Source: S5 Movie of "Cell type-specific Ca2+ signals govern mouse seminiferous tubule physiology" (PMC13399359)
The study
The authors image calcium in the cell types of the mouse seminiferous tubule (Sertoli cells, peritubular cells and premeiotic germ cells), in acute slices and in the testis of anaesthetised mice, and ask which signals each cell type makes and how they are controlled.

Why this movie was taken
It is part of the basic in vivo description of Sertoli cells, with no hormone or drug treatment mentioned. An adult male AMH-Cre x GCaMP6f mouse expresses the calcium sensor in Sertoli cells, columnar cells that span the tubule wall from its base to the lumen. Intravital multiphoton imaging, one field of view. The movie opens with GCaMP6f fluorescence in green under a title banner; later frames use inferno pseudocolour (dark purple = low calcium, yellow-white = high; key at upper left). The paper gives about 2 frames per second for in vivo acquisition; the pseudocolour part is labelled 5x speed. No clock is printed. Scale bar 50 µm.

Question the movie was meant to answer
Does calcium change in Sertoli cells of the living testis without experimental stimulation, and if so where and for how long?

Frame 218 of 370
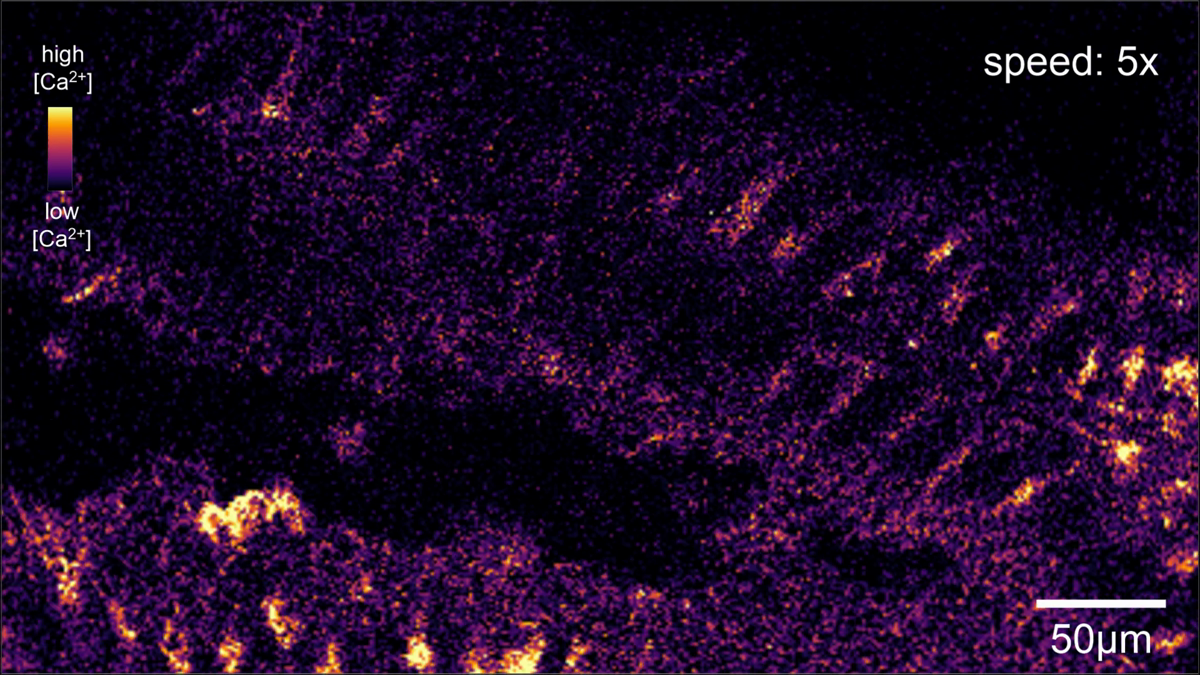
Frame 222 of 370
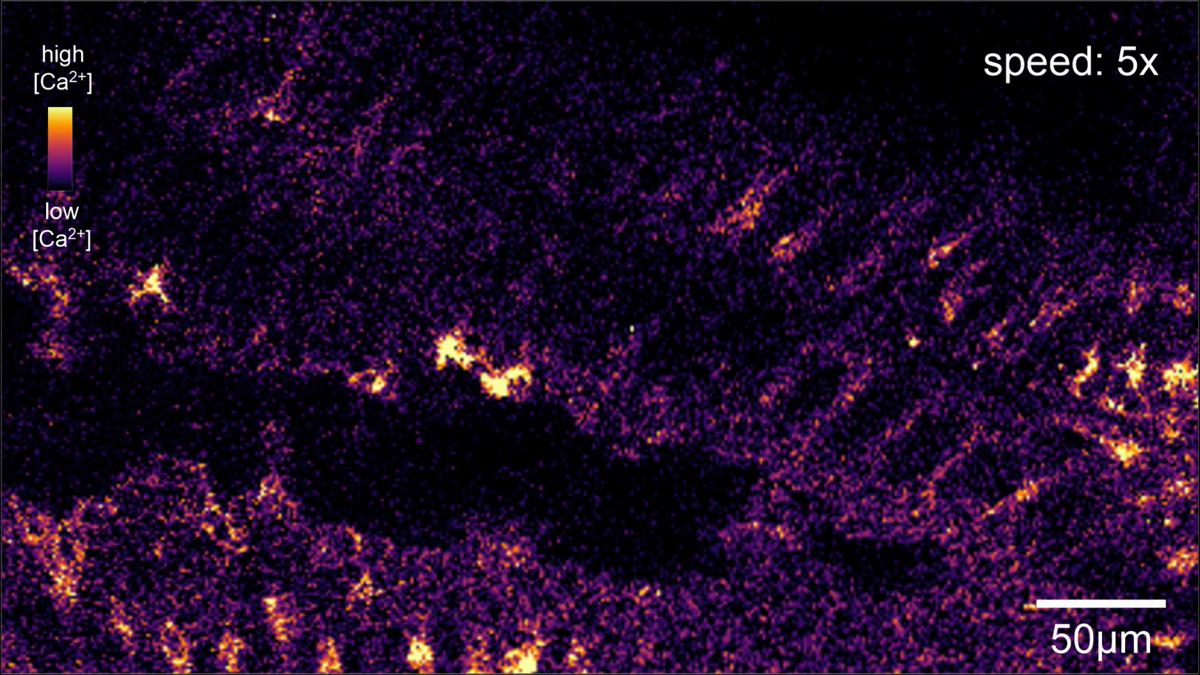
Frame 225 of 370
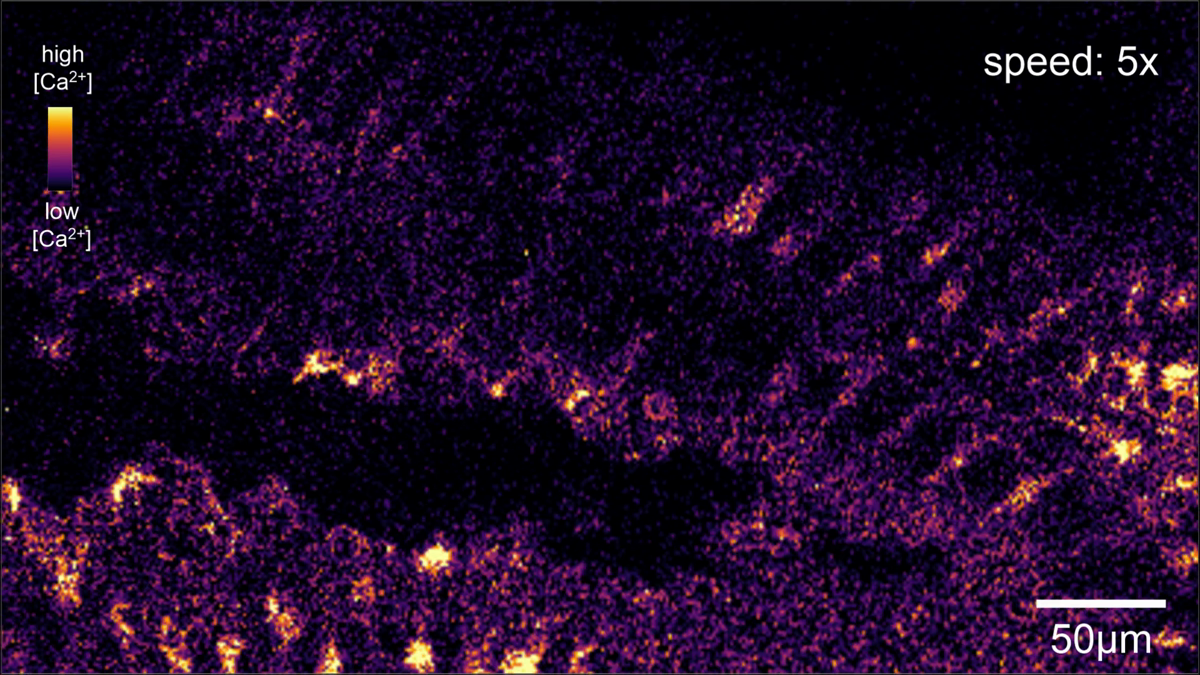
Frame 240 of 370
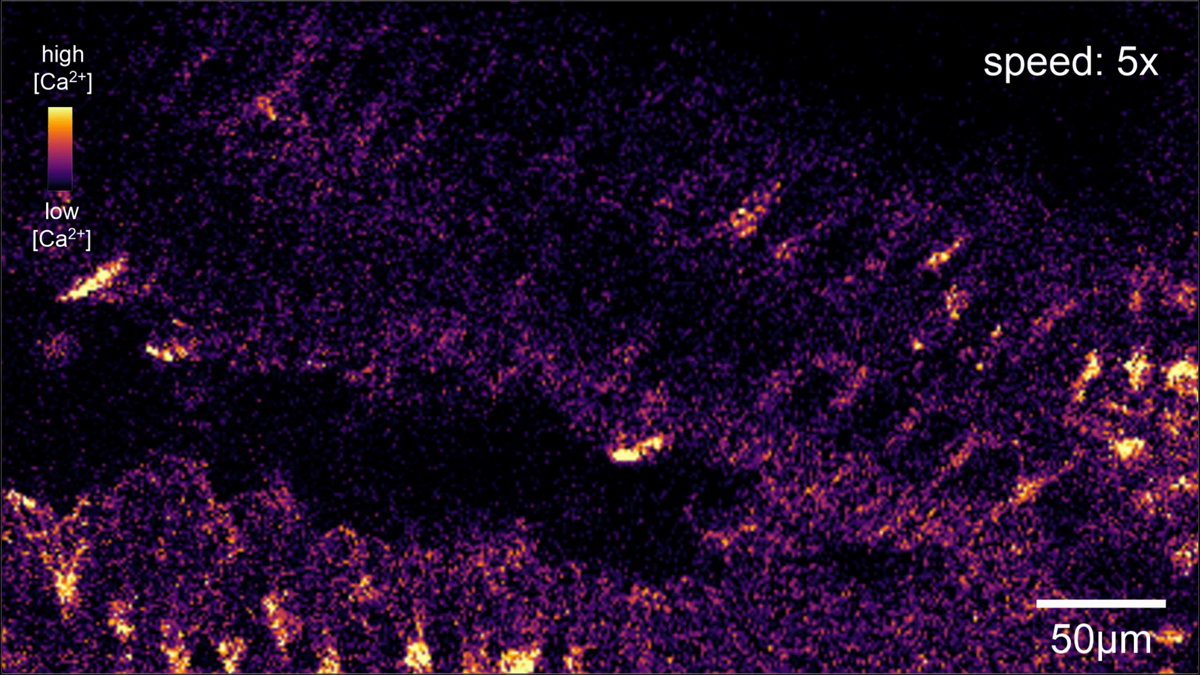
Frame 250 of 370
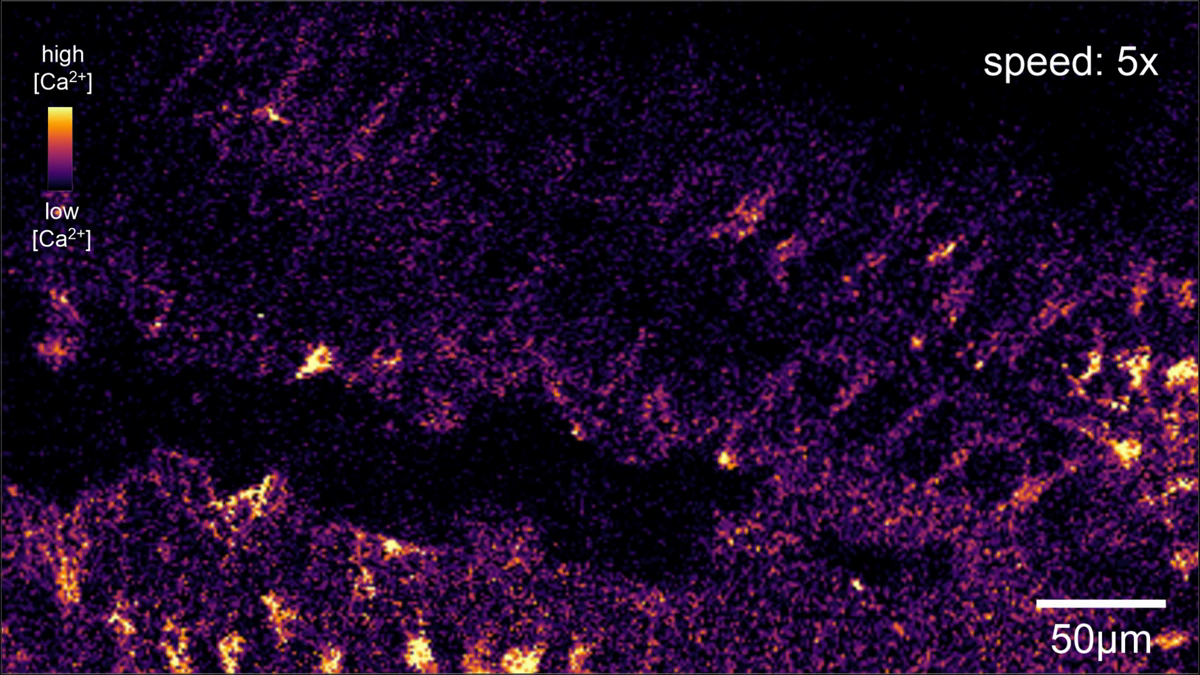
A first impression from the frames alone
The same apical territory makes both large fills and tiny partial signals. At 218 a scalloped signal about 40 µm wide covers this bulge. Later, parts of the same bulge light separately: a branched meshwork (250), a compact patch (253), a slanted rod (274), an upright rod (284), a small cap (305), a branched line (337), two adjoining foci (341) and another cap (368-369). The large signals at 253 and 299 cover neighbouring stretches of similar width. Inference: apical Sertoli cytoplasm is divided into subdomains that usually fire alone and occasionally recruit a whole territory, comparable to puffs and larger regenerative events in other cells. The 40 µm territory may be one cell's apical arbor or several cells'.

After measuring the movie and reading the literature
Sertoli tips light in patches and wider waves
In one film of a living mouse testis, the same stretches of lumen-facing Sertoli cell cytoplasm sometimes light as a small calcium patch and sometimes as a spreading wave, but event sizes form a continuum and the film cannot show whether small and large signals come from the same cell.

Sertoli cells wrap developing sperm in branching cytoplasm that reaches the lumen. The first reader saw one lumen-facing bulge light sometimes as a 40 µm sheet and sometimes as fragments, and proposed that a cell has apical subdomains that occasionally recruit the whole territory.

What this film cannot test comes first: it has no single-cell label, one optical section, about two frames per second and no drug. Cell identity and release mechanism stay open.

The sighting is real. The live part has negligible drift and a sign-flipped search finds no comparable events. The bulge gave 2 wide events and 9 small ones. All four active wall stretches I examined mix both. Details need correcting: 341 belongs to the second wide event, and 305 lies on the neighbouring hump.

The interpretation is weaker. Frame 218 is a snapshot of a wave, right half first. Of 34 large wall events with a visible start, 32 began in under half their footprint and 33 then spread outward. Above 40 µm2, 136 wall events follow one smooth size distribution, which is the first reader's own refuting condition; including smaller events the test is a tie. Small events are not nested in large ones beyond chance.

How many cells take part is unknown. Stalks under the lower wall are 19 µm apart. Fourteen of 34 large events span at least two spacings, so more than one cell is plausible there; 20 of 34 do not, and along the wall only 7 of 100 events do. The slice movie S7 is a warning: one band holds two shapes that each repeat faithfully but do not resemble one another. Apparent partial and full signals can be neighbouring processes. That is one movie, and not shown for this bulge.

A mosaic of apical domains remains possible. Small events cross large-event borders less than shifted copies do, but shared edges are absent on the bulge's own wall once repeated sites are controlled, and moderate on the other.

The paper already reports adluminal confinement, hotspots and waves, and one luminal trace has large and small peaks. Its Figs 3-7 and S2 show no event-area plot. Astrocytes show recurrent variable-size domains, and abortive and propagating waves are a known series. What is left is a new case of a known kind. Sparse Sertoli labelling with faster volumetric imaging would decide it.

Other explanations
1. Subdomains of one cell that usually fire alone and occasionally recruit the whole arbor (first reader). Probability ~0.25. Needs sparse labelling: cannot be run here. FOR: small events recur inside large footprints; same-pixel peak is about 0.72 of the large event's (42 small events, unfiltered set); small events straddle large borders less than shifted copies (0.31 vs 0.47 ± 0.04, 0 of 250 shifts as low); 20 of 34 large events are narrow enough for about one to two stalk spacings. AGAINST: no two size classes above 40 µm2; full nesting no commoner than chance (0.34 vs 0.37 ± 0.04, p 0.81). Puffs are untested: imaging is ~2 Hz.

2. Different cells with interleaved apices, each with its own fixed stencil. Probability ~0.45 as a contributor; not exclusive of the best explanation. FOR: in S7, one band holds two stencils (5 and 6 sampled frames, two episodes each; mostly r 0.75-0.95 within, 0.64 lowest; 0.15-0.35 between) plus a small spot (3 frames, r 0.79-0.86); the row below also has distinct patterns. AGAINST: one slice movie, frames picked by eye, no cell label; not shown for the S5 bulge.

3. Noise, drift or display: <0.03 for the listed events.

4. Section plane cutting 3D events at different depths: ~0.3 as a contributor; one plane, not testable.

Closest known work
Nearest opened: PMC13399359 (source): same cells, adluminal transients and waves. Left as new: recurrence of small and wide events on the same wall stretch, and the single continuum of event area, in one film.
PMC4632942 (astrocytes, awake mouse cortex; passages opened): spontaneous subcellular domains of 3.5-241 µm2 with recurrent hotspots in single sparsely labelled cells. Same kind of behaviour in another supporting cell; there cell identity is known.
PMC4300085 (model; passages opened): puffs, abortive waves (5-25 µm) and propagating waves (>25 µm) from one mechanism, citing Xenopus oocytes. Same general idea, other cells.
Not opened, search abstracts only: PMC8455828 (inner-ear supporting cells); PMC4288706, PMC7253181 (puff-to-wave). Three Sertoli searches returned no other in vivo Sertoli calcium study.

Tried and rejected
Two size classes above 40 µm2: not found (n=136); at lower cuts two components are preferred or tied, which depends on the floor. Small events nested beyond chance: no (p 0.81). Fixed large borders: three fills share a right edge within about 5 µm but left edges differ by up to 14 µm. Edge clustering on the lower wall: not supported once repeats are controlled. Drift, saturation and sign-symmetric noise as causes: rejected. First pooled counts included off-tissue components; redone wall-only.

